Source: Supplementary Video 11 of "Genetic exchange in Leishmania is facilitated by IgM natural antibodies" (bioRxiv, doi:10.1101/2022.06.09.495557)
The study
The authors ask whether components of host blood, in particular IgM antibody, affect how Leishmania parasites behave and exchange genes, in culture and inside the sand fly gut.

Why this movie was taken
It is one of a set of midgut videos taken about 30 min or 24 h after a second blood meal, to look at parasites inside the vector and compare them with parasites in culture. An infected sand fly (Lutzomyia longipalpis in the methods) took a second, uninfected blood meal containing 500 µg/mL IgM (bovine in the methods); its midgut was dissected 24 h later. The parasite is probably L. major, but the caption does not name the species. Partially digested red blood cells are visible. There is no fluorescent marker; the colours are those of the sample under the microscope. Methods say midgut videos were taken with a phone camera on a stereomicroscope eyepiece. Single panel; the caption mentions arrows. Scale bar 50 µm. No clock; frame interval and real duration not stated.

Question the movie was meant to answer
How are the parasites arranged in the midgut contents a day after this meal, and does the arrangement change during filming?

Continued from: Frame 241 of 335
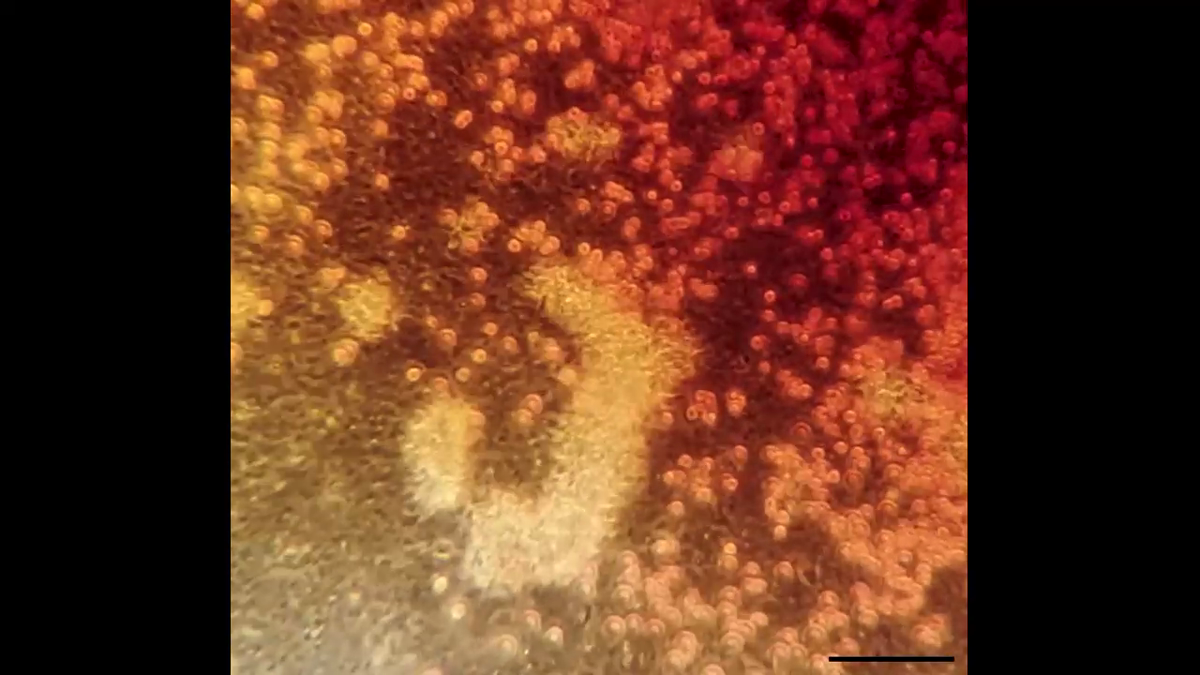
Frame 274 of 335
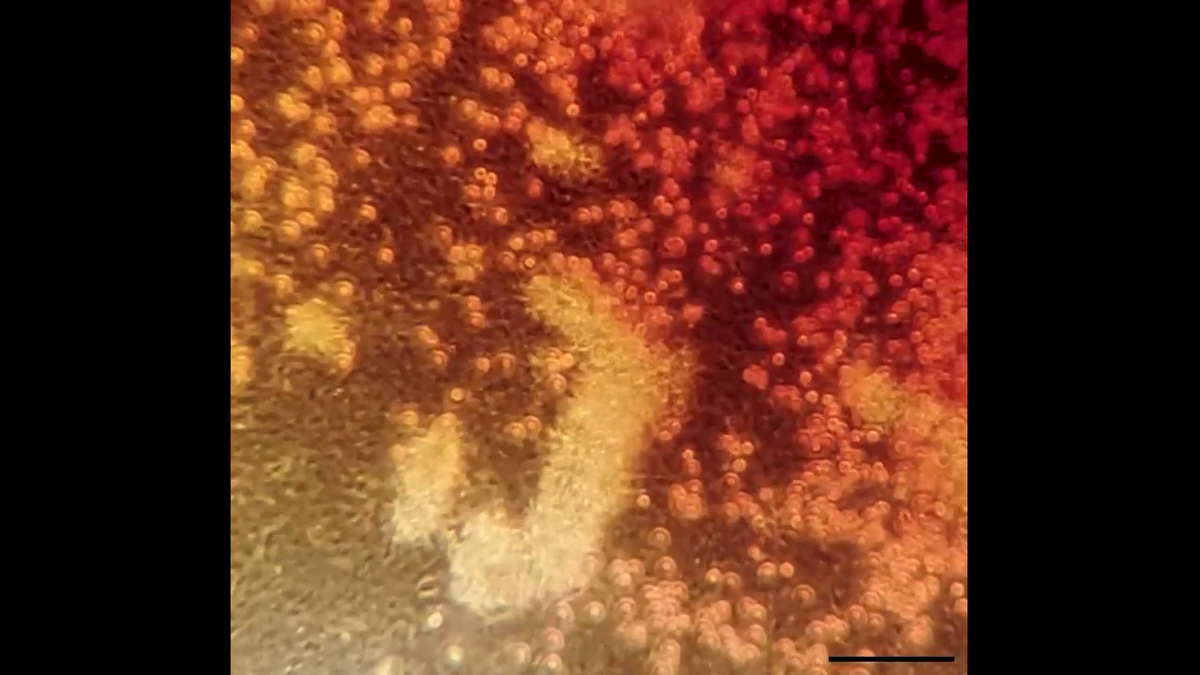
The joined middle cluster and long mass still behave as one flexible, adhesive body. Its lower part moves farther than its upper end, slightly undoing the earlier shortening, and the hook at its base tightens, deepening the notch between the two former masses. No seam reopens down to the base, so the join survives this bending, although overlap in depth remains possible.

The left cluster leans further and stays beside the hook's tip with only fringes between them. The weak link has neither recovered nor clearly let the cluster go.

A small rosette farther out moves about 20 µm away from the large mass, carried with nearby red cells, so nothing here suggests mutual attraction. One red cell stays at its rim but shifts from one side of its lower edge to the other, as if loosely stuck and rolling; simple co-drift could also explain this. The loose tangle above the left cluster opens and closes without lasting growth, fitting rotation or focal change rather than assembly. Many single parasites remain free.

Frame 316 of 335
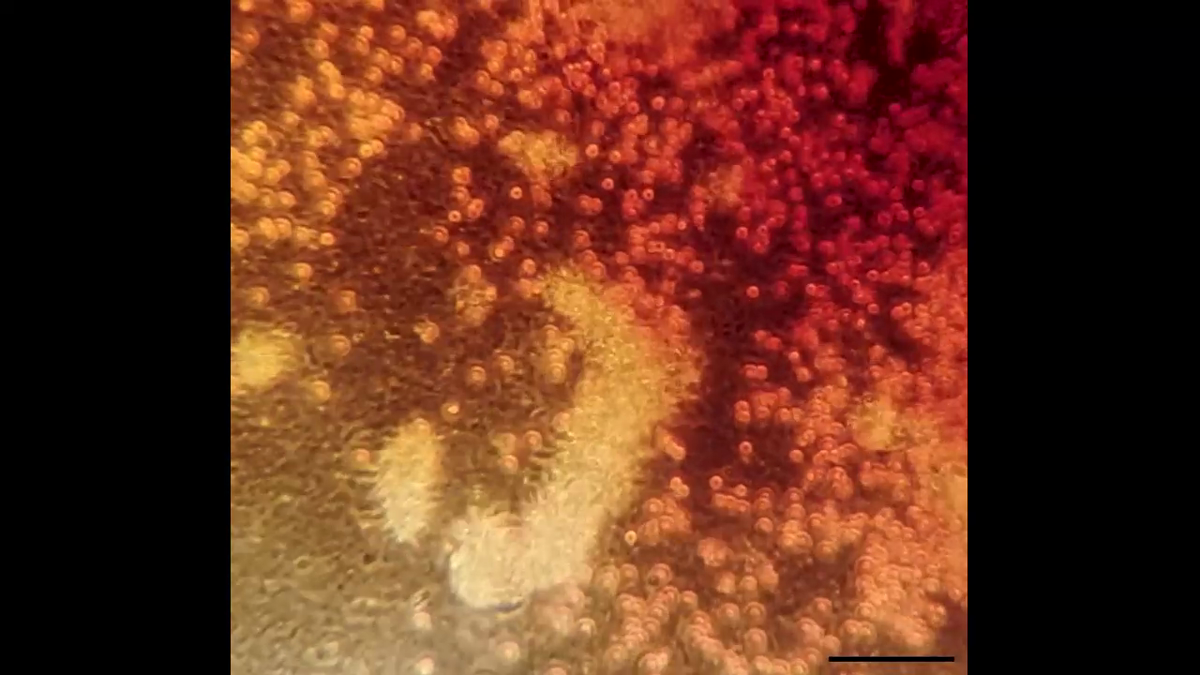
The weakest link in the chain now appears to have given way. The left cluster drifts several micrometres outward while the hook's tip stays almost in place. Fringes still meet across the bridge at first; a narrow fluid gap then opens near the middle of the interval and stays open. The cluster leaves as a compact oval with no visible trail of parasites, so adhesion within it outlasts the bridge, although thin flagellar or gel strands could be too fine to see. In contrast, the join between the middle cluster and the long mass still holds as the body relaxes from an angular bend into a smoother crescent.

Uneven flow is probably pulling the pieces apart. The outlying rosette moves another 25 µm or so away, and the neighbouring red cells spread out, leaving a wider space still filled with single slender parasites. Aggregation therefore remains partial. The red cell nearest that rosette now sits clear of its rim, which weakens the earlier suggestion that it was stuck there.

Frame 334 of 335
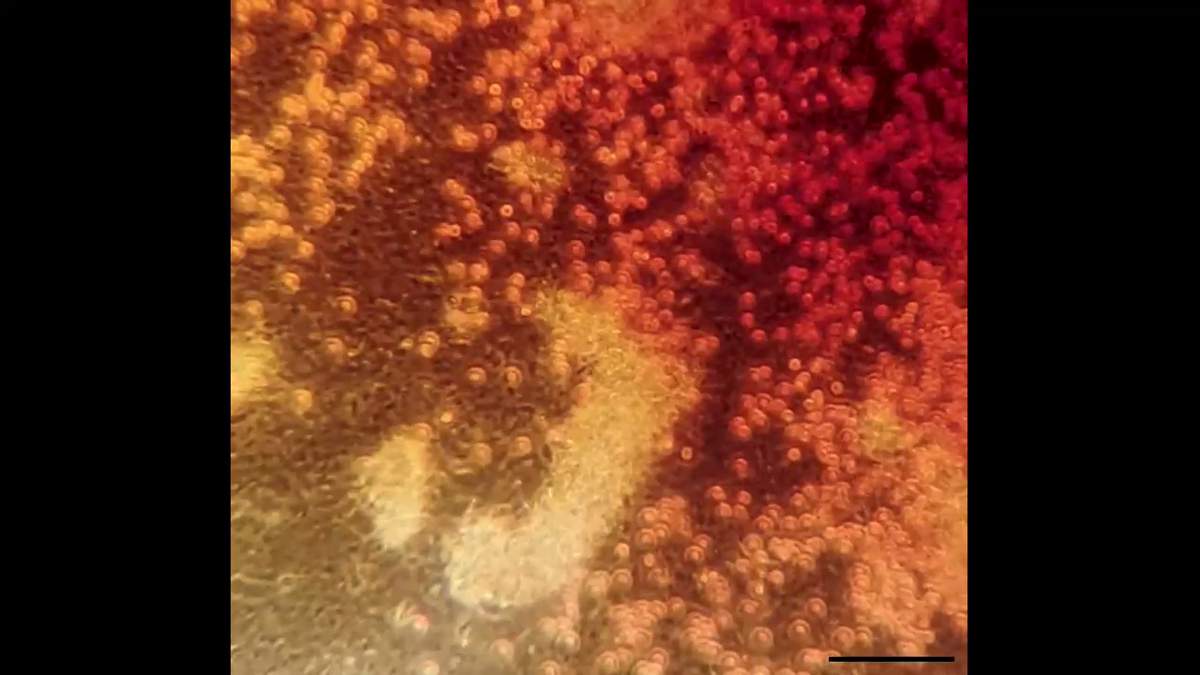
The final arrangement is one large adhesive body, several small separate clusters and a surrounding population of free parasites. The detached left cluster drifts a few micrometres further from the hook's tip and the fluid gap stays open, so the separation holds to the end of the movie. It still sheds no visible stream of parasites.

In the large body, the upper end sinks several micrometres with the neighbouring red cells while the base barely moves, so the crescent shortens slightly. The former seam does not reopen, which again fits a soft, cross-bonded mass, though tilt could contribute. Red cells remain along its shoulder, trapped or weakly stuck.

The outlying rosettes persist without joining it; the clump beyond the shoulder fades, probably through focus or overlying red cells. Over the movie, then, existing aggregates joined and separated under flow, with no clear recruitment of single swimmers. IgM remains a plausible glue, but testing it needs a meal without IgM.

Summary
Leishmania promastigotes in the midgut contents exist in two states: single cells in the fluid, and dense masses that hold together while flagella or slender bodies keep moving at their rims. Adhesion must therefore outlast the parasites' motility. IgM could cross-link surface antigens, but secreted gel or flagellar adhesion could also bind them. Real time is unknown, so timing is by frame number.

At frame 1 two touching rounded clusters lie beside a curved mass over 100 µm long, with smaller clusters nearby. All drift with the red cells, bend and rotate. Contacts between masses form and fail repeatedly: the two rounded clusters part between frames 29 and 55 and touch again between 110 and 134, while the middle cluster and long mass press together around frames 85–92 and then separate. Between frames 151 and about 160 the seam between the middle cluster and long mass disappears along about 30 µm; it stays closed to the end despite bending. The left cluster joins at the same time through a neck of about 15 µm, which shrinks to about 6 µm after frame 204 and gives way to a fluid gap at about frames 290–295. Uneven flow probably drove much of this. No clear recruitment or release of single parasites was seen.

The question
The movie partly answers it. The arrangement is clear: a day after the meal, parasites are partly aggregated into rounded and elongated masses, with many remaining free among undigested red cells (frames 1, 83 and 334). The arrangement does change, but by rearranging existing masses. The middle cluster and long mass apparently fuse (open seam at 151, continuous by 160, held at 241 and 334), and the left cluster joins the same body for about 45 frames before its link narrows and later parts. Overlap in depth could mimic a join. Another midgut movie in the same set, also 24 h after an IgM meal (Supplementary Video 12), shows a small cluster meeting a larger one and staying attached to the end, so clump fusion is not peculiar to this gut. A culture movie without added IgM (Supplementary Video 7) shows mostly separate parasites, but it was filmed at 30 min and at much lower density, so it is not a matched control. This movie itself cannot show how the masses first formed, whether IgM caused them, or whether parasites exchanged genes.

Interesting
First, contacts between masses differ in outcome, and the widest one lasted. The middle cluster and long mass let go after touching over less than 20 µm but held after meeting over about 30 µm, while the left cluster's 15 µm link failed. Bond strength may simply grow with the number of parasites bridging the contact, though flagellar interlocking, local glue or a different pull could also explain it. I am moderately sure of the difference, since depth is unresolved and there are only three contacts. Confocal imaging of labelled parasites under controlled shear would test it.

Second, several small clusters look like rosettes, with slender cells or flagella radiating outward (the upper cluster, frames 1 and 182). Parasites may attach by one preferred pole. Confidence is low to moderate; labelling flagella and cell bodies, with antibody staining for IgM, would show which end is anchored.

Third, many parasites stay single beside adhesive masses. They may differ in developmental stage or surface antigens, or simply have met too few neighbours. The coexistence is certain, its cause a guess. Sorting free and clustered cells, comparing stage markers and bound IgM, then remixing them would test this.

